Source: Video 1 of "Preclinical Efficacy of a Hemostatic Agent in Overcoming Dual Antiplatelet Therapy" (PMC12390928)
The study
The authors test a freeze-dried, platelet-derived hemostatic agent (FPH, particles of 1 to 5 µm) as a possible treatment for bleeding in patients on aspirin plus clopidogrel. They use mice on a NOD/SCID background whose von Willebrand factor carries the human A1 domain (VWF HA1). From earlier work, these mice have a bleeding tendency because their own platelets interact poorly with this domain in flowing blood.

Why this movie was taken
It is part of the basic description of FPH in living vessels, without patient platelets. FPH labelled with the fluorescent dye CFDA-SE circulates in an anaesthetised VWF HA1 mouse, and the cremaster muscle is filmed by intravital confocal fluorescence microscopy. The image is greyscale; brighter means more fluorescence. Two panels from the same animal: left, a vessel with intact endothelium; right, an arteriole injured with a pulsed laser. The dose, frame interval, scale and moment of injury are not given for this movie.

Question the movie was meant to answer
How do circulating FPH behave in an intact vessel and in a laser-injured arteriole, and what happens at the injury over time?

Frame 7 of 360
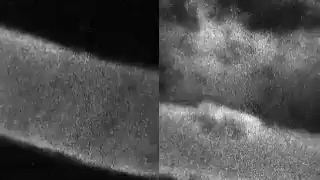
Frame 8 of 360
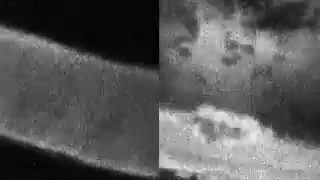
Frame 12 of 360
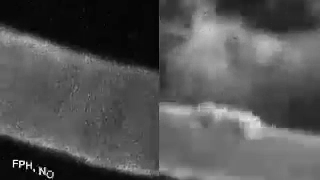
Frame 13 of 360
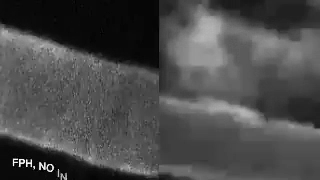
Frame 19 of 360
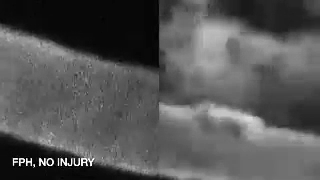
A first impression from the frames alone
A label-excluding core lies on the blood-facing side of the labelled layer. Seen: one to three dark pockets recur at the same site under the band (8, 31, 57, 103, 155, 206, 257, 298, 329), clearest in bright, narrow-lumen views and faint in dim, wide views. Inference: an unlabelled mass, probably mouse platelets, fibrin or packed red cells, sits partly off the midplane, with FPH toward the wall rather than mixed through it. That would mean FPH and native clot occupy separate zones. It would be notable in a mouse whose own platelets bind this VWF poorly, because FPH might be seeding native clot. The order of deposition cannot be seen.

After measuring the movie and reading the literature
A dark pocket lies under the hemostatic plug
Where freeze-dried platelet particles gather at a laser injury in one small artery, a lasting patch holding less label than the neighbouring blood sits just inside the bright layer, but the film cannot say what that patch is made of.

What this movie cannot test comes first: the composition of the dark region, when it formed, and its depth. There is one lesion, one label, no pre-injury frame and no known z position.

Within that limit the dark core is real. After registration to the wall, the region just inside the bright band was below 95% of neighbouring lumen in 316 of 324 usable frames from 31 to 360 (mean 81%); an identical downstream window never was (0 of 324). The eight failures fall at focus or position jumps, and the five I viewed still contain a pocket. Before frame 31 the count is only 17 of 30. In a left-vessel control 13 of 360 frames fell below 95%.

The bright band peaks outside the straight line joining the flanking walls in 317 of 324 frames, and the core lies inside it. The labelled agent therefore looks more like an outer cap than a uniform plug, though the line is extrapolated and band and core might differ in depth.

The first reader said the core is faint in dim, wide views. That is true early (absent in 1-6 and 13-16, present in 7-12), but later it appears in dim views too, and contrast is then unrelated to brightness. I do not claim growth or shrinkage.

The interpretation is only partly supported. Label deficit beside a wall-side FPH layer is seen; clot identity is untested. Mouse platelets in a zone apart from FPH fit poorly with the paper's two-colour still, where they overlap the brightest FPH and the dark zones are largely negative for both; they are also a minor, non-growing component. That is one image from another lesion, so it lowers rather than removes the possibility that FPH seeds native clot. Red cells or fibrin are plausible, but fibrin is shown only as projections without FPH. Displaced wall remains a serious rival, and my shadow test was inconclusive.

The other movies cannot test repetition. All source figures were opened; only Figure 3B shows comparable zones, undiscussed in the passages I read. The nearest opened precedent is the vaulted jugular thrombus, capped outside with red cells within. What remains new is a similar-looking layout with an infused freeze-dried product, in one lesion. A multi-label z-stack begun before injury would decide it.

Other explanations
1. Displaced or damaged wall pushed inward, with FPH in a pocket outside it (about 20%). For: the band lies outside the extrapolated line (317 of 324) and wall is unlabelled. Against: pockets change shape and weaken, which is weak evidence because focus drifts. Untested: no wall label.
2. Compact native mouse platelets (about 15%). For: they form a compact mass in Fig 3B. Against: that mass overlaps bright FPH and the dark zones are mostly red-negative; FPH is 84.3% of clot area and mouse platelet area does not grow over 10 min. One projected or single-plane image cannot exclude layering in depth.
3. Optical shadow or out-of-focus effect (about 17%). For: early visibility depends on plane. A shadow test was inconclusive: core ratio does not follow band brightness (rho -0.02, p 0.75) or lumen brightness (rho 0.06); fast changes show only slightly stronger contrast when brighter (rho -0.21). This neither proves nor excludes a shadow, since the movie has no known depth.
4. Compression or display artefact (about 3%). Against: 0 of 324 downstream windows show it.

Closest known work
Nearest opened: PMC8445961 (passages). Mouse jugular puncture thrombi are capped from the extravascular side, with inner vaults open to the lumen that collect red cells. Same: cap outside, a different space within. Differs: native platelets, vein, needle hole, electron microscopy. What is left as new: a similar-looking arrangement around an infused freeze-dried product in one laser-injured arteriole, with contents unknown.
PMC12390928 (source, opened): same agent, mouse and injury; Fig 3B pictures label-poor zones but I found no analysis of them.
PMC2861630 (opened in passages): coagulation factors occupy distinct zones. Differs: venous shear, FeCl3, no FPH.
PMC3562181 (abstract only): PS exposure and fibrin confined to the thrombus centre. Differs: native platelets.
Ten searches of titles and abstracts found no paper on FPH layering.

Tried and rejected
The first unregistered dark-spot search leaked outside the vessel after frame 285 and gave spurious strong correlations with brightness and wall position; replaced. A darkest-60-pixels statistic separated core and control poorly before frame 31 and in 256-280 and failed in 297-302. My earlier argument that contrast in bright planes counts against a shadow was dropped: the measured dependence is absent or weak. Growth was not claimed: frames 7-12 already show the core before it vanishes in 13-16. Late shrinkage was not claimed because focus and position drift.

